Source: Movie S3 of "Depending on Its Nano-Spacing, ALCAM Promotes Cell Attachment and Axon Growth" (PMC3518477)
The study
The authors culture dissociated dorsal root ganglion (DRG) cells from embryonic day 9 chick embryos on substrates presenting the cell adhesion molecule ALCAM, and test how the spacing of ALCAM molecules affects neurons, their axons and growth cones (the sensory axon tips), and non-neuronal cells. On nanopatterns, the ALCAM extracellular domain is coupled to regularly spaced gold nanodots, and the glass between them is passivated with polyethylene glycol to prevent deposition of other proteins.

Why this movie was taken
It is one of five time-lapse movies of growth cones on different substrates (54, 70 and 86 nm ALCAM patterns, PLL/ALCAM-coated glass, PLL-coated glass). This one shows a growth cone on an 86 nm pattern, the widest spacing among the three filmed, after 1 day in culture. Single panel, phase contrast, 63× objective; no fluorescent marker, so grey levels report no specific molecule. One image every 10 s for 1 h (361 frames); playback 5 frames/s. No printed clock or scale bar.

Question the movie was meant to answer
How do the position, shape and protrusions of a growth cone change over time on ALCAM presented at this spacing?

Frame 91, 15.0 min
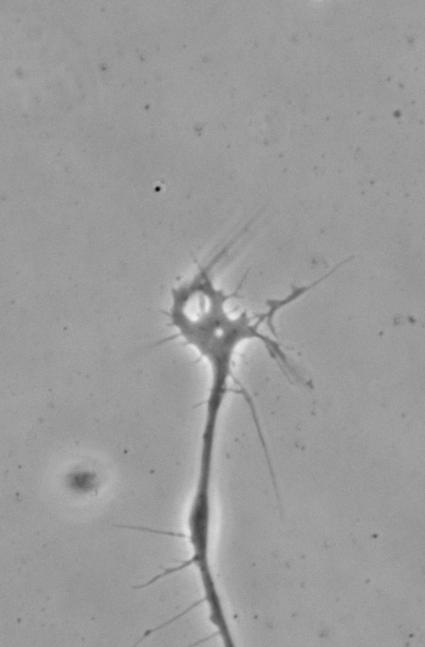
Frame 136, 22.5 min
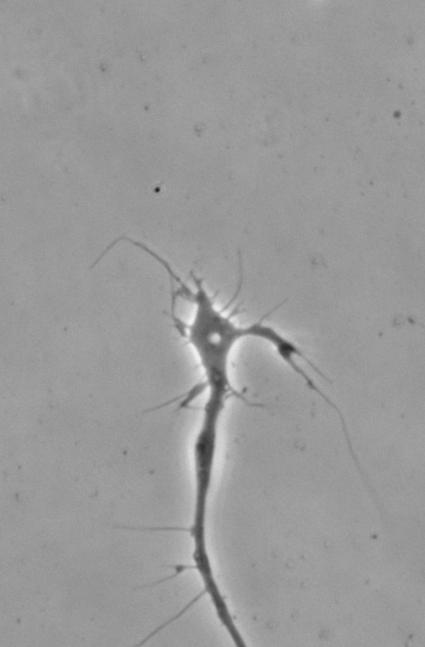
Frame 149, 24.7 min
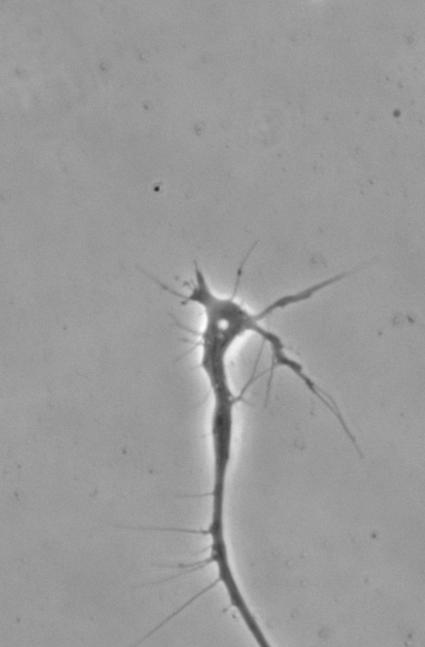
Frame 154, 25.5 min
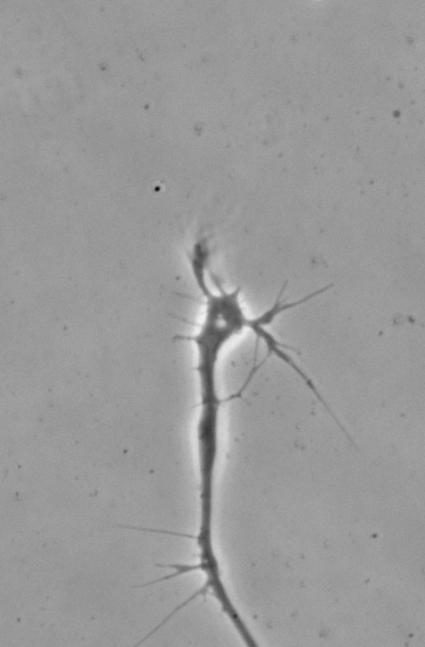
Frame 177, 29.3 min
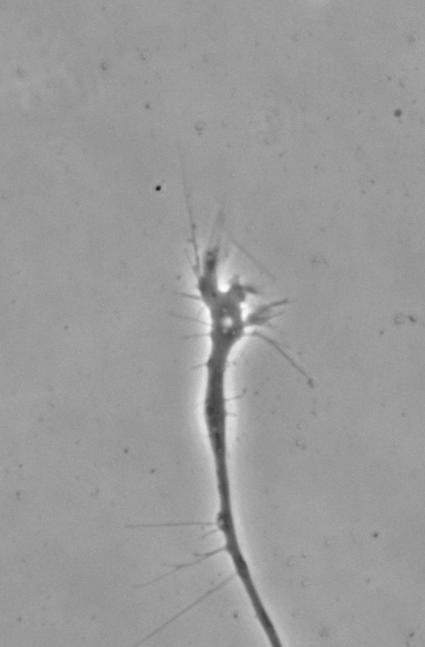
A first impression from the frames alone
The travelling axoplasmic swelling stops at the former growth cone site and later sprouts filopodia there. Seen: the swelling moves forward along the shaft until about 40 min, merges with the old palm body, and then sits for the rest of the hour at nearly the same substrate position that the palm held at about 15-33 min. There it becomes compact, keeps short anchored spikes and sends out a long process by 50.7-53 min. The notes follow its starts and stops but do not explain the place where it stops. Inference: the old palm may leave durable contacts or a locally reorganized cytoskeleton that traps axoplasm and keeps protrusive capacity, perhaps as a nascent branch site. A growth-cone-like wave that stalls on reaching the old cone is an alternative.

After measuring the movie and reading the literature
Axon swelling merges with an old growth-cone remnant
In one filmed sensory axon, a slowly moving bulge ended by fusing with a thick remnant left where the growth cone had rested, and its spikes were mostly inherited rather than newly sprouted: the one long process slid back from the new growth cone.

The first reader saw a bulge travel up a chick sensory axon, stop where the broad growth cone had rested, and sprout there. In this single axon the place is right, the trapping idea is not shown, and the sprouting is mistaken.

Two tests came out against a strong reading. The same swelling passed 2 of 2 earlier, briefer growth-cone sites; it was somewhat slower near them, but 15-26% of arbitrarily shifted site pairs were as slow, and it also paused elsewhere. And the point of least sideways jitter lay at rows 352-357 when the swelling arrived, at the lower edge of the old palm, reaching the bulb only after 50 min. So an anchor at the bulb as cause of the arrest is not demonstrated.

What is seen: in a drift-corrected width kymograph the palm rests at rows 308-353 from 15 to 28 min. A separate swelling climbs behind it, from row 545 at 11 min to 376 at 39 min. By 40-45 min the two are one, and a compact bulb stays at rows 302-331 to the end. Overlap with the old palm outline is 74% at first and 34% at the end, as the axon swings.

The palm never wholly left. Before the swelling arrived, rows 300-319 were still 22-24 px wide against 10 px just behind. Excess area there fell as material went into the new growth cone, rose on merger, and fell again. The swelling ran into a surviving remnant.

The spikes are at fixed rows: 2 of 2 followed from 36 to 60 min are present in every frame, against 0-7% in control rows. They probably date from the palm, though back-tracking has gaps. The long process of 50-53 min starts on the new growth cone; its base slides about 70 px back along the shaft and lands on the bulb, then shrinks. No branch forms.

Other movies: 0 of 4 show a swelling meeting an old palm; 2 of 4 show spikes or a thickening left behind, judged by eye.

The source paper measures the growth cone and fixed-cell branching, not the shaft behind. The nearest paper opened reports slow bulk forward drift, braked by adhesion, in this cell type. Left over is one example of a swelling fusing with a growth-cone remnant; the cause, contents and generality are untested.

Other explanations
(1) Stop-go swelling that stalled there by chance (about 25%). For: seven slow bouts, several with no old site; n = 1 arrest, about 15 min before the film ends. Against: it fused with a widening already there.
(2) Spacing set by the new growth cone (about 10%). For: new palm stalls at rows 204-249 from about 43 min with the bulb about 90 px behind. Against: from 12 to 28 min the palm stood still while the gap closed from about 185 to 91 px.
(3) Actin-driven growth-cone-like wave (about 5%). For: moving thickening. Against: spikes stay at fixed rows as it passes. Needs an actin label.
(4) Drift or focus artefact: excluded for position.
(5) Nascent branch at the bulb: not supported, 1 of 1 long process slid in and shrank, 0 branches.

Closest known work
Nearest opened: PMC5544698 (passages), chick sensory axons in which microtubules, docked mitochondria and phase-dense material drift forward in bulk at 1-100 um/h, with adhesion as friction. Same cell type, compatible speed. What is left as new: one discrete swelling fusing with a surviving growth-cone remnant.
PMC6168249 (passages): fly dendrite actin blobs moving about 1 um/min stall where branches appear; here no branch followed and nothing is labelled.
PMC4805541, PMC5741660 (openings only): actin waves along neurites. PMC9406316 (opening only): mechanical surroundings and varicosities.
PMC2845293 (growth-cone-like waves): tried, not in the open collection. From memory, not found by search: Szebenyi et al. 1998, paused cortical growth cones leaving active shaft regions that later branch; probably the closest precedent, untested here.

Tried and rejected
Old sites slow swellings: not above shifted-site null. Anchor centred on the bulb: only from 50 min, despite the pooled minimum at row 320. Bulb sprouts the long process: rejected. Every rearward filopodium stops at the bulb: not established; on the left at 42 min one base moved 259 to 302-317 but another ended near 280-289. First-site shaft fixed in place: rejected, rows near 560 shifted about 90 px. Speck tracking unreliable, replaced; simple centroid tracking lagged, replaced by tracking guided by hand-read peaks. Kymographs of S1, S2, S4 too poor to count as absence. Ten searches found no direct match.

